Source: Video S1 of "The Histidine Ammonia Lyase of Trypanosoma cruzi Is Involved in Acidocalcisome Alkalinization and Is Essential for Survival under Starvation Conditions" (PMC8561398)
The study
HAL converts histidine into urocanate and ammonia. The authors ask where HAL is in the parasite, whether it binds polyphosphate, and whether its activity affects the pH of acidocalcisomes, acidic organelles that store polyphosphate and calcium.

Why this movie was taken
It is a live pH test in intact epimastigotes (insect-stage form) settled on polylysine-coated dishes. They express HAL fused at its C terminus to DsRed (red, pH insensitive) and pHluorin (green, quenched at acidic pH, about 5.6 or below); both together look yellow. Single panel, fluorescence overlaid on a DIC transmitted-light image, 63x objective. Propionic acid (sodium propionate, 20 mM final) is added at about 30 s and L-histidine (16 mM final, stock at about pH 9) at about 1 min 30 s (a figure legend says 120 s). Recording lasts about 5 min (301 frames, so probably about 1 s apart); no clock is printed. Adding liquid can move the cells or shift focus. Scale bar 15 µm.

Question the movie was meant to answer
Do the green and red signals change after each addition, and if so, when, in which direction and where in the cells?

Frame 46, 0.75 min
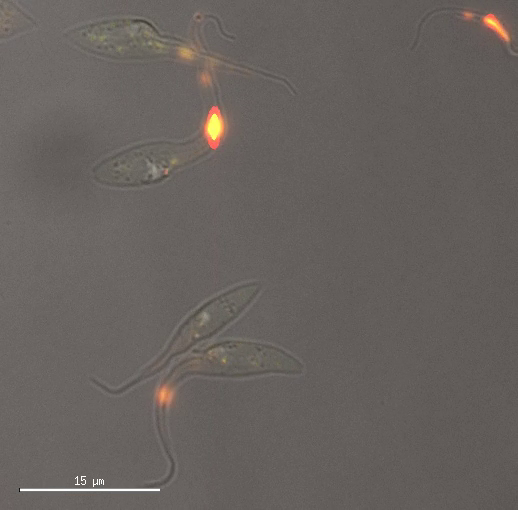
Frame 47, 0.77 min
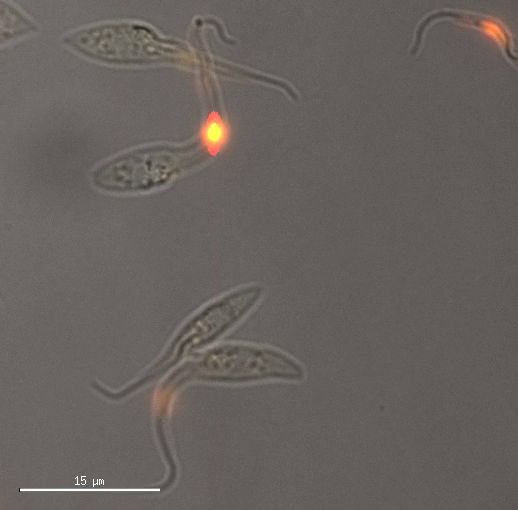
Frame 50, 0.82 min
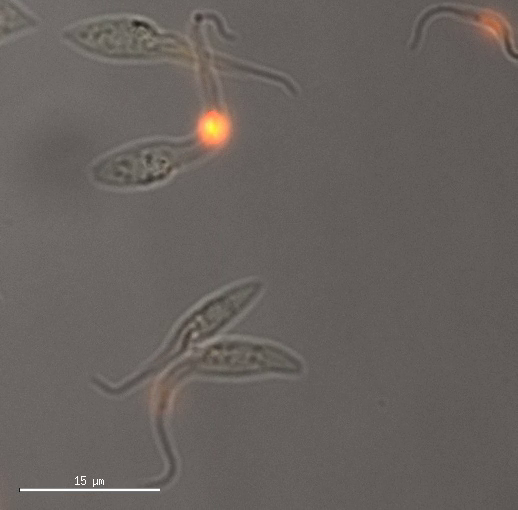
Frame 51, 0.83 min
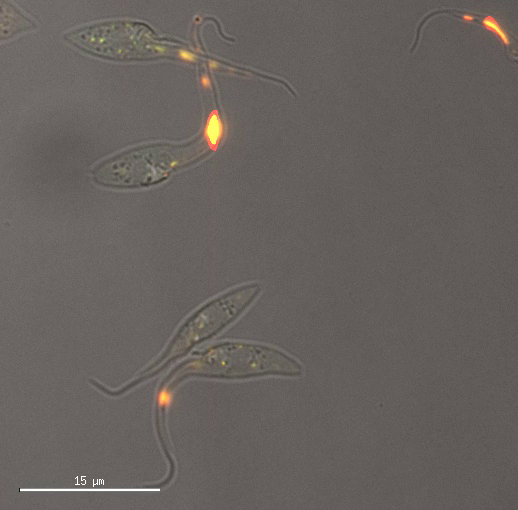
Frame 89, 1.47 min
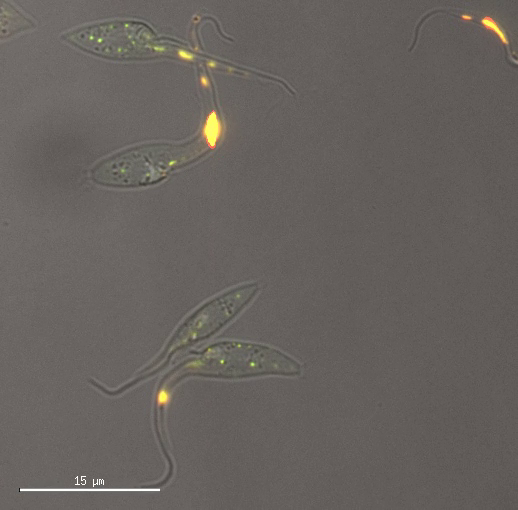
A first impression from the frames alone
Parasites reverse part of the acid load before histidine acts, in a fast phase and then a slow one. Seen: pHluorin returns within a few seconds to about 25-50% of rest, slips back by about 0.73 min, then climbs slowly to about 35-60% by 1.68 min. The background predicts recovery from histidine, not before it. The phases could be acid-pulse mixing followed by plasma-membrane proton export, or HAL acting on the cells' own histidine pool. The last would be a new role for HAL as a ready buffer.

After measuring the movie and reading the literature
Parasites partly regain pH before histidine is added
After an acid pulse, the parasites' green pH signal falls to about a tenth of rest and climbs back to about half before any histidine arrives, but the paper's own graph already shows this, and the cause was not tested.

No movie holds propionate constant, blocks proton pumps or lacks HAL, so the cause of what follows is untested. What is seen is clear. When propionic acid reaches these parasites the green pH sensor almost goes out: across 26 usable spots in five cells it falls to 9% of rest, returns to 35% within four frames, and then climbs from 32% to 48% before histidine takes it above rest. All 26 spots climb slowly and in all 26 the first phase is faster, about 20-fold at the median. Never-saturated spots agree. DsRed bleaching is not the cause, since before acid red falls while green stays flat, but it makes ratio plots exaggerate the climb.

The backward slip is not established. Green falls in 23 of 26 spots, by a median of two points, just before focus is lost; the ratio does not fall. Some flagellar deposits do lose green alone. Times need correcting to about 2 s per frame.

Recovery before the next addition appears in 2 of 2 other movies with propionate. In S3, 5 of 5 regions rise in a fast and a slow phase, though focus also changes early and 2 of 5 fall back later as their red signal drops. S2 gives direction only.

Propionate is pipetted into a still half-millilitre, so I read the fast phase as a local overshoot that mixes away, possibly with some focus effect. The slow climb is straight, 0.31 then 0.32% per frame, which fits steady proton export better than fading dilution; epimastigotes do extrude protons (PMC6974456). One measurement goes against export: in S3, after glutamate, green jumps in 5 of 5 regions and then declines in all five. The paper says glutamate changed nothing in this assay; its acridine-orange control was flat (Fig 3E).

HAL acting on stored histidine stays possible at about 5%. The enzyme prefers pH 8-9 (PMC12203737) and slow recovery does not scale with red signal, though the fast gain leans that way without significance.

The result is already in print. Fig 4D plots the drop, rebound and slow climb in two cells; the text does not discuss it. Its use is cautionary: histidine arrives on a rising baseline, and the live glutamate control is not flat. The jump at histidine, 48 to 141% within three frames, is far larger and faster than the baseline climb.

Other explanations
1. HAL acting on the cells' own histidine, about 5%. For: HAL is overexpressed as a fusion; nothing excludes it. Against: TcHAL is most active at pH 8-9 and was assayed only from 6.8 up (PMC12203737); slow slope unrelated to spot red signal (26 spots, Spearman -0.04, p 0.84), a weak test because ammonia diffuses. Red against fast gain gave 0.36, p 0.07, not significant but in the direction of this rival.
2. DsRed bleaching or lost energy transfer: under 5% as cause of the green rise; before acid red falls 1.28 to 0.98 with green flat 1.01 to 1.00 (8 spots). It does inflate ratios.
3. Focus: not the slow phase (stable focus); accounts for frames 46-50 and probably most of the slip; may add to the fast phase (DIC defocused in frames 34-36, though red deposits keep width and peak).
4. Saturation: rejected; never-saturated spots give the same shape.
5. Propionate metabolism as an acid sink: not excluded, no test.

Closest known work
Nearest: PMC8561398 itself (opened), same movie, Fig 4D plots the recovery without comment; left as new: only the per-spot count and the untested cause. PMC6974456 (opened, passages): proton extrusion and pH 7.36 in T. cruzi epimastigotes; differs in using BCECF in suspension and no propionate load in passages read; it cites older T. cruzi pH work I could not open. PMC12203737 (opened, passages): TcHAL pH optimum and knockout; no acid-load recovery in passages read. PMC3685010 (opened, one calibration passage): pHluorin with weak acids in bacteria; recovery not read. PMC9064095, PMC4282566 (abstracts only): recovery after acidification in mammalian cells and fly neurones.

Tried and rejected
Saturation, DsRed bleaching, DIC leakage as causes. The slip: 23 of 26 in green, absent in ratio. My earlier statement that S3 has a less distinct fast phase with smooth deceleration was wrong: a check finds fast above slow in 5 of 5 regions, then a nearly straight climb in most. Slope against red: none. S2 box traces unusable; unique frames summed instead. First script ran out of memory. Ten searches found no propionate-recovery study in T. cruzi.

